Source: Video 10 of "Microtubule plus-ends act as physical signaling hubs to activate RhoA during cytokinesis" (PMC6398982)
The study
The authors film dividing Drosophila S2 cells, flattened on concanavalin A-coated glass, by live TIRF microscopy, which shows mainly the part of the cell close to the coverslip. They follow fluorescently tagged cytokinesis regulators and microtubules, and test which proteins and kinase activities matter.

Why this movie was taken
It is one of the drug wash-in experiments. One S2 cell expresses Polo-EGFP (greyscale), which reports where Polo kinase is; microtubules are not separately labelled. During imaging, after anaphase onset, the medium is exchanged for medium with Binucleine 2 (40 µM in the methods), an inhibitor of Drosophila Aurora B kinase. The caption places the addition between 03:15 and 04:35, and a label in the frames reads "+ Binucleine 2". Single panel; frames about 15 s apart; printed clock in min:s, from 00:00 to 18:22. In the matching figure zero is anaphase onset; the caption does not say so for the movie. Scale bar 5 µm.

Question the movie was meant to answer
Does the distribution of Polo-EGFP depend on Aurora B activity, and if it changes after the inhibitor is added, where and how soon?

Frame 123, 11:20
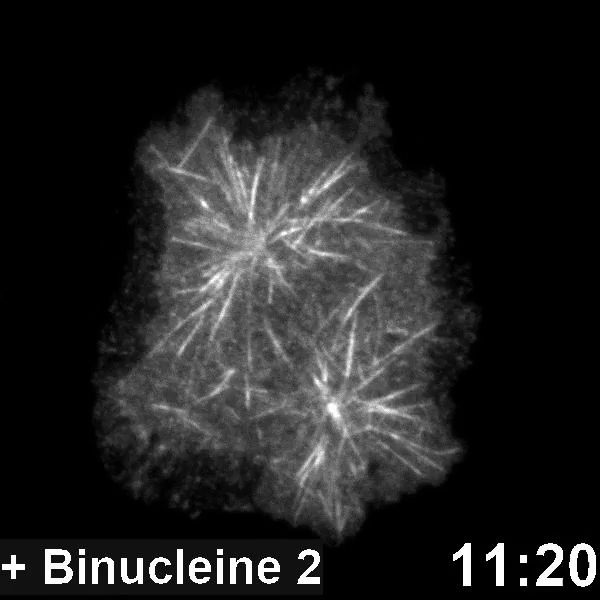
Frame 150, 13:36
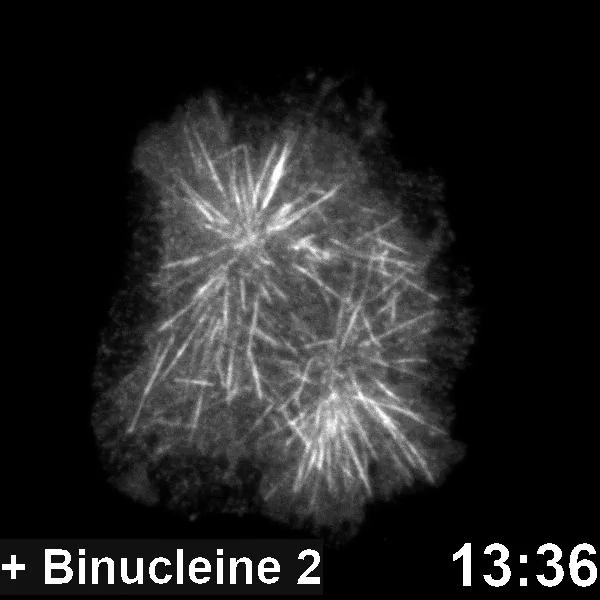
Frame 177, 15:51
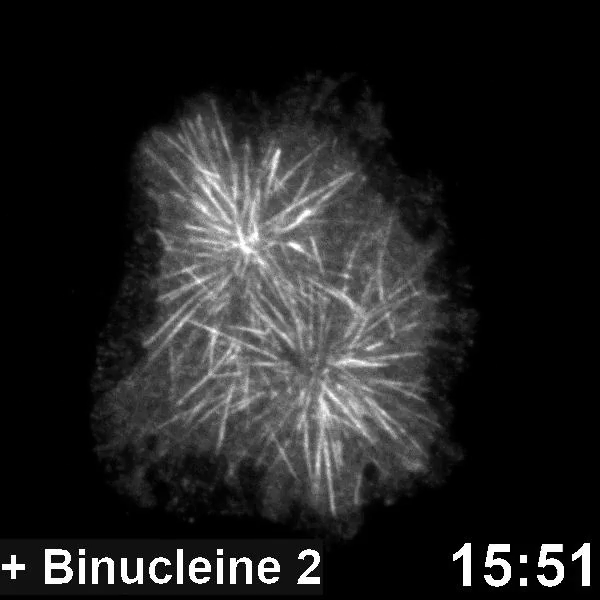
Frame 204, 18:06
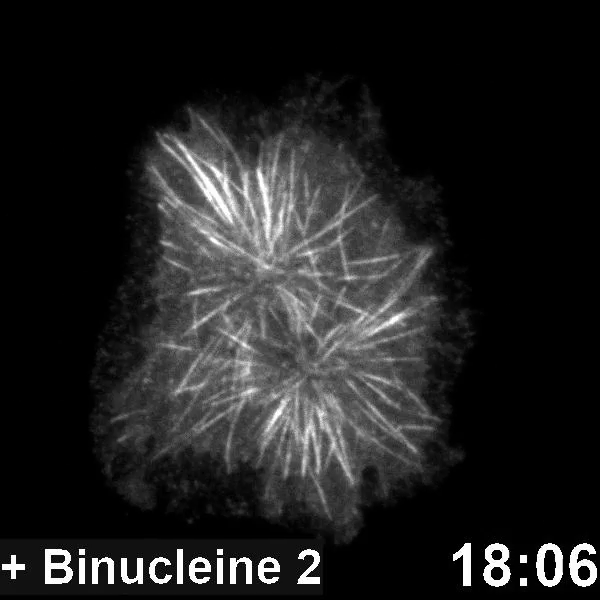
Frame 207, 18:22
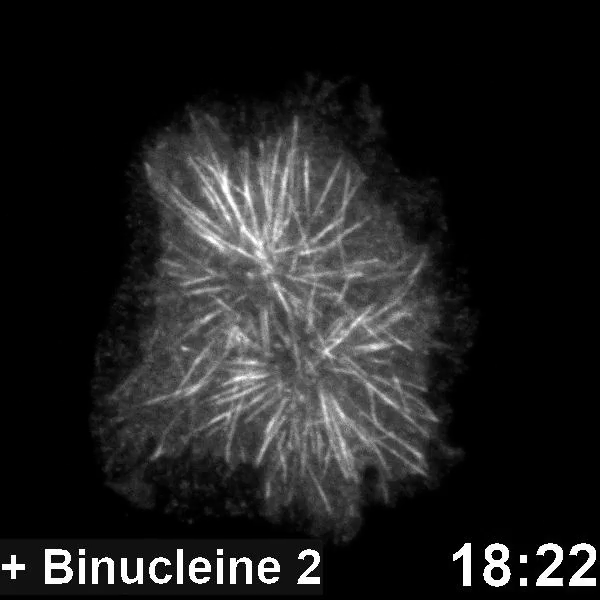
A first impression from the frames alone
The aster that moves inward seems to be the one with a dense bundle behind it, which suggests the poles are pushed together off the cortex. Seen: from about 12:21 to 15:51 the lower centre does most of the moving, and from 12:51 to 14:51 its shafts form a dense fan toward the lower margin, away from the other pole. From about 16:21 to 17:51 the upper centre moves roughly 2 µm toward the lower one, while a bright, nearly parallel bundle links it to the upper-left margin, again on the side away from the other pole. When that bundle loosens at 18:22 the approach has stopped. Inference: the notes blame a weak midzone, but that only removes a strut and something must still supply inward force. Microtubules growing against the margin behind each aster could do so, and would explain why the poles take turns. Main alternative: a tilting pole would bring outward-slanting shafts into the TIRF layer and shorten the apparent distance without any push. This is one cell with two episodes.

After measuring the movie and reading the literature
Spindle poles converge after Aurora B inhibition; cause unclear
In one dividing fly cell filmed after an Aurora B inhibitor was added, the two microtubule asters moved together one after the other, from about 12 to 6 micrometres apart in the imaged plane, but whether the bundles behind them pushed them is untested and the timing differs between the two asters.

The test that would settle this, cutting the rear bundle or measuring pole distance in 3D, cannot be run on these movies, and the available timing test supports pushing in only one of two episodes. The finding is therefore a description of one cell, with its cause open.

Two asters normally stay apart late in mitosis because microtubules from opposite poles are cross-linked between them. In this cell, given an Aurora B inhibitor after anaphase onset, they converge: about 12 µm apart until 12:40, about 6 µm at the end. They take turns, as the first reader said. The lower moves about 3.4 µm, then the upper about 1.9 µm. Drift is negligible and the margin moves at most about 0.6 µm.

If shafts growing against the margin drove each aster, the rear bundle should strengthen first. For the lower aster it mostly does not. Its bright core moved 2.0 µm by 13:10, whereas shaft signal in a fixed rear wedge peaked a minute later. Against my reading, rear shafts existed beforehand and their signal rose briefly at 12:10, before the fastest motion. The core then faded from the imaged layer and left a hollow centre, so part of the later fan is probably due to lift or tilt. Tilt alone is unlikely, because the core moved while bright and the upper centre stays visible.

For the upper aster the upper-left bundle leads motion by about a minute, and an earlier, weaker signal was also followed by a small movement. Two other upper measures give an ambiguous order. The claim that motion stopped when the bundle loosened rests on the final interval alone.

One measured comparison points to the midzone: an untreated Polo-EGFP cell with a bright midzone stays at 12.2-14.0 µm for 28 minutes, though it shortens by 1.3 µm near the end. The treated cell shows no such band, but Polo is not a microtubule label, and another inhibited cell keeps MKLP1 at its midzone. The other inhibitor movies cannot test repetition.

The figure of this cell stops at 06:05, and the passages read do not mention the approach. Nearest known work is aster pushing off boundaries in fly explants; central spindle collapse is mentioned after Pavarotti RNAi and loss of overlap collapses yeast spindles. What is left as new is a single unreported case of alternating convergence. More inhibited cells with tubulin, centrosomes, 3D imaging and solvent controls are needed.

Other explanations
1. Rear bundle pushes the aster off the margin (first reader). Needs bundle before motion in both episodes, and force on cutting. Timing: 1 of 2 episodes (upper) has the bundle first by about 60 s; in the other (lower) the strong fan comes after 2.0 µm of core travel and velocity leads. For: pre-existing lower shafts and a small rise at 12:10; the upper 10:40 signal followed by about 0.8 µm movement; boundary pushing is established in Drosophila explants. Against: ambiguous lag in two other upper measures; shafts look mostly straight, not buckled (by eye). Cutting cannot be tested here. About 0.2 for both episodes, 0.35 for the upper alone.
2. Tilt or lift of poles shortens only the projected distance. Needs 3D data, not available. For: lower core fades from 13:25, leaving a hollow with the fan starting away from it. Against: lower core moved 2.0 µm while bright; upper centre stays visible during its run. Sole cause about 0.1; likely contributor to the later lower displacement and the fan.
3. Contraction of the margin. Lower margin moved about 0.6 µm against 3.4 for the pole; upper-left margin about 0.5 µm, late. About 0.05.
4. Drift, splice or display scaling: excluded for this interval; below 0.02.
5. Motor pulling between overlapping asters: compatible, untested; counted within the best explanation.

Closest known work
Nearest: PMC10911390 (opened, passages). Drosophila explant asters move away from a boundary by effective microtubule pushing. Same: an aster leaving a boundary. Differs: free asters in extract, rear microtubule signal reduced rather than dense, paired asters separate rather than converge, ablation done.
PMC1894651 (opened, passages): Polo::GFP in Drosophila cells; mentions early collapse of the central spindle after Pav RNAi. Differs: RNAi, no acute Aurora B inhibition; no pole approach measured in the passages read.
PMC9018073 (opened, passages): fission yeast spindles collapse when Ase1-dependent overlap is lost. Same principle, different system.
PMC3080273 (opened, passages): normal S2 anaphase B elongates about 5 µm.
Left as new: one unreported instance of alternating aster convergence after Binucleine 2, mechanism unknown.

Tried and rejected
Moving rear wedge versus velocity: not causal evidence because the wedge moves with the centre; replaced by a wedge fixed in the cell. Circular-shift test: not decisive given trend and one event per aster. Core-spot tracker: used only to 13:10, since its last two points jump as the spot fades. Video 15 as best repeat: one-sided fan at the right-hand aster by 11-12 min, no obvious large approach by eye, not measured. Videos 11 and 16: no asters visible. Corrected from my first draft: the lower rear wedge was not simply flat, and the upper signal at 10:40 was followed by movement.

